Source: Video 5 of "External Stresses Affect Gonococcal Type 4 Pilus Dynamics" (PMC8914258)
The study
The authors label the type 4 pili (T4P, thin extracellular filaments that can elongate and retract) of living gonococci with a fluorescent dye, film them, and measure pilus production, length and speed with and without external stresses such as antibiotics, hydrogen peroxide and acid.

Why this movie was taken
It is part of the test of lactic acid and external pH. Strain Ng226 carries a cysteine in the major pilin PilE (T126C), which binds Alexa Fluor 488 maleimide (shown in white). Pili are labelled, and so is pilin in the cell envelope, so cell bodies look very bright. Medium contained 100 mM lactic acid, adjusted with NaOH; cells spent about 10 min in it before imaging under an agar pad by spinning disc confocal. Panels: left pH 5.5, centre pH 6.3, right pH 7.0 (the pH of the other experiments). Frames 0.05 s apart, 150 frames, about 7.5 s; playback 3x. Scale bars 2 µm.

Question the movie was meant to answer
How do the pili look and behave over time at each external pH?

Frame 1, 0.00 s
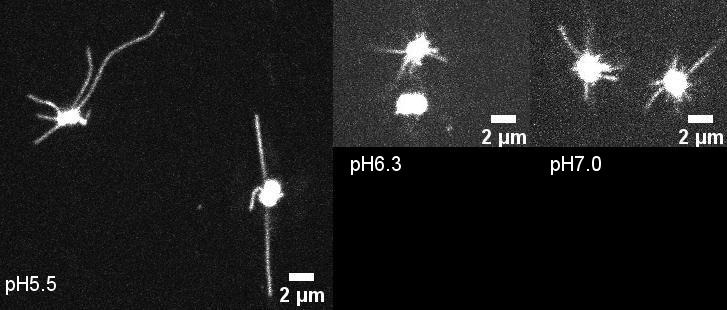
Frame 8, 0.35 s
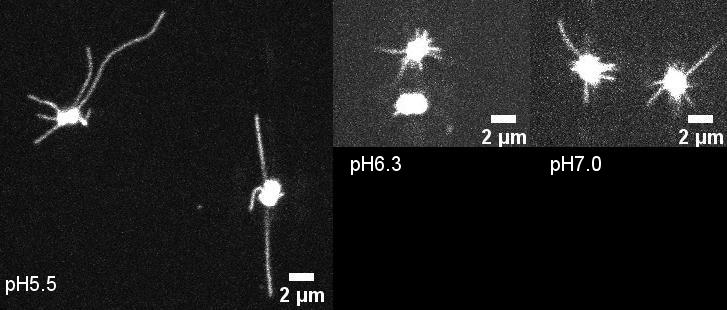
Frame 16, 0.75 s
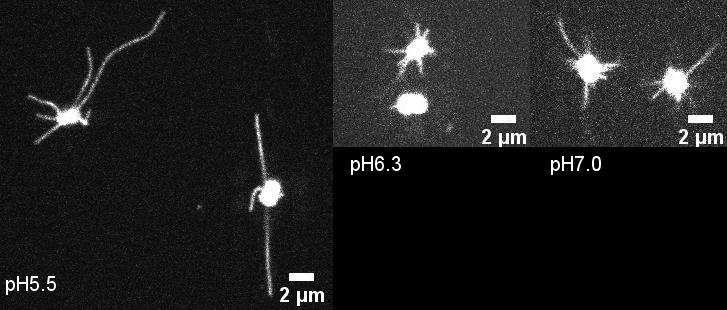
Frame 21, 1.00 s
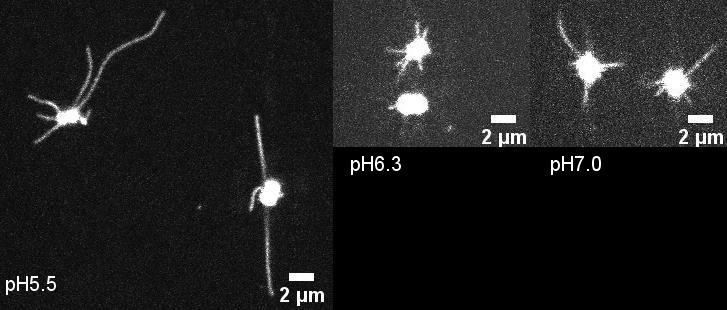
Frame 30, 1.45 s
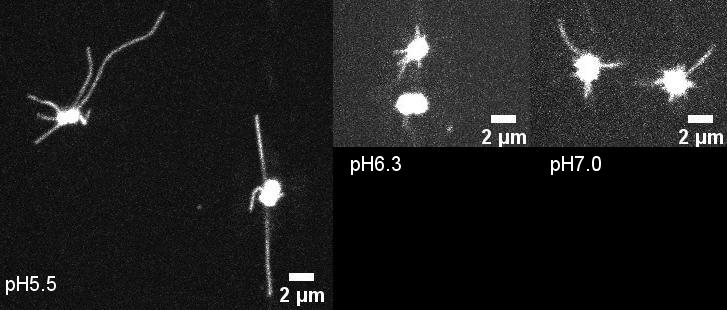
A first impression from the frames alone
Very long filaments without visible pilus births suggest retraction failed before elongation. Seen: pH 5.5 filaments reach about 10 µm, beyond the 1–4 µm pili of the other panels, yet during the movie none grows and no new long spike appears. Inference: if both motors had stopped together, lengths should resemble a frozen pH 7.0 snapshot. Excess length suggests a period when PilF-driven assembly outran PilT-driven retraction, followed by arrest of both. Lateral or end-to-end pilus association could make long structures without that order. Display scaling may hide faint short pili.

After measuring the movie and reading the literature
Acid-treated gonococci: long, motionless pili, no new ones
In the two gonococci filmed at pH 5.5, unusually long surface filaments stay fixed in length and place for 7.5 s and no new bright ones are detected; the paper already reports the extra length and failed retraction, whereas the lack of growth is visible in the movie but not measured there, and its cause is untested.

Gonococci push out type 4 pili with PilF and reel them in with PilT. The first reader saw very long, still filaments at pH 5.5 and proposed that retraction failed first and both motors then stopped.

What cannot be tested comes first. The movie starts after the event, no other movie is at pH 5.5, and there is no energy or viability readout. So order and cause are inference, and every count below is for two cells over 7.5 s.

The observation holds. Seven of seven traced filaments, 1.8 to 10.6 µm, keep their tips within 20-30 nm, while three of three pH 7.0 pili cycle under the same tracker. Only one exceeds 10 µm. A birth detector finds none in either cell, against 4-15 per cell in the other panels, 23-27 in seven of seven dynamic Video 1 cells and none in three bald cells. At looser settings pH 5.5 gives up to two events, as bald cells do. A spike-in test sets the limit: synthetic births at 60 display units are found in 23 of 24 trials per cell, at 15 units in at most one of 24. Existing filaments are mostly 70-170 units. Births of similar brightness are therefore excluded; dim or unlabelled ones are not. Length alone does not freeze a pilus: a 5.7 µm one in Video 1 retracts.

The filaments also lack sideways jitter, so they may be stuck to the surface. One bowed base flattens by about 80 nm, the only clear filament movement.

The first half of the interpretation is the authors' own: pili beyond 30 µm, no retraction, PilT inactive, PilF functional. The second half is unreported; pH 5.5 is absent from Fig. 6D-F and Fig. S10. Visible pilus number here, about four to seven, resembles the normal means of 4.5-5.7 in Fig. S10. If births had continued at about 90/min without retraction, hundreds would be expected. This suggests initiation stopped early, not why.

A direct PilF stop is not established. The paper's pilT mutant is also static, so losing retraction may suffice. Acid damage is as plausible: dye enters gonococci from pH 5.5 in similar lactic acid medium. Pinning could still tips but not prevent births. Joining remains possible for the brighter right-cell filaments, one of which dims toward its base with little widening.

Acid exposure included about an hour of labelling, not only ten minutes.

Verdict: real, mostly in the source paper. What is left is one narrow, unplotted point: no detectable growth or bright births in two of two cells.

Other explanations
1. Retraction block only; growth then ends because pilin or assembly sites are used up (0.35). For: static pilT pili (Fig. S6); ordinary pilus number; the left cell with most traced length has the smallest saturated body, 1.4 against 2.2 µm2. Against: bodies still saturated with labelled pilin; size may be focus or cell-cycle stage. Untested.
2. Energy collapse or dying cells (0.35). For: same-type medium with 100 mM lactic acid, propidium iodide enters from pH 5.5 after 40 min (PMC4726613); CCCP lowers production and both speeds. Against: CCCP is not reported to lengthen pili. Untested.
3. Surface pinning (0.15 as main cause). For: no sideways motion; the static result for tips could partly reflect this. Against: cannot stop new pili; the one moving base flattens rather than bows out.
4. Bundling or end joining (0.15 as contributor). For: right-cell filaments are 1.3-1.7 times brighter than left-cell ones, and the upper right one rises from about 300 to 570 along 1.4 µm with little width change (0.29 to 0.27 µm), which focus explains poorly. Against: left-cell filaments share one brightness (330-380), no distal steps. Not excluded for the right cell.
5. Hidden dim or unlabelled births (0.1): not excluded below about 15-30 display units; in pilT cells new pilin is said to be unlabelled.
6. Long pili present before acid (0.05).
7. Display scaling as the whole cause (<0.05): 2-4 fold dimming keeps 9-14 births per pH 7.0 cell, though 16-fold dimming loses all.

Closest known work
Nearest: PMC8914258 (source, opened): same phenotype and same motor-imbalance reasoning. Left as new: only that 2 of 2 filmed pH 5.5 cells show no detectable extension or bright births, which the paper does not quantify.
PMC4726613 (opened passages): 100 mM lactic acid in GC medium; killing and dye entry from pH 5.5; no pili studied.
PMC3691265 (opened passages): proton motive force and external pH related to gonococcal motility speed; internal pH falls with external pH over 6-7.5; no pilus imaging at pH 5.5 in passages read.
PMC5142622 (opened passages): weakened PilT in gonococci; mentions bundles; no acid in passages read.
PMC6762196, PMC6821130, PMC11300603: titles and abstract openings only; PilT/PilU and bidirectional CpaF motors.

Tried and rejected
My earlier claim that 16-fold dimming still leaves detectable activity holds only for the fluctuation metric (with bright bodies left undimmed); the birth detector finds 0, 0 there, so the exclusion of hidden pili is narrowed to bright ones. Pilin-dilution gradient as a growth record: R_down dims at its base with widening (0.38 to 0.27 µm), fitting focus; R_up dims with little widening, so label dilution or joining remain open, no claim. Absolute bundle counts across panels: laser power and gain unknown. Rigid cell motion fit: noisy. Failed line fits in a check (long y=75, hook y=195; short_up y=97 noisy) and the first fit of L_long in a check ignored. Haze around the right cell: steady, not counted.

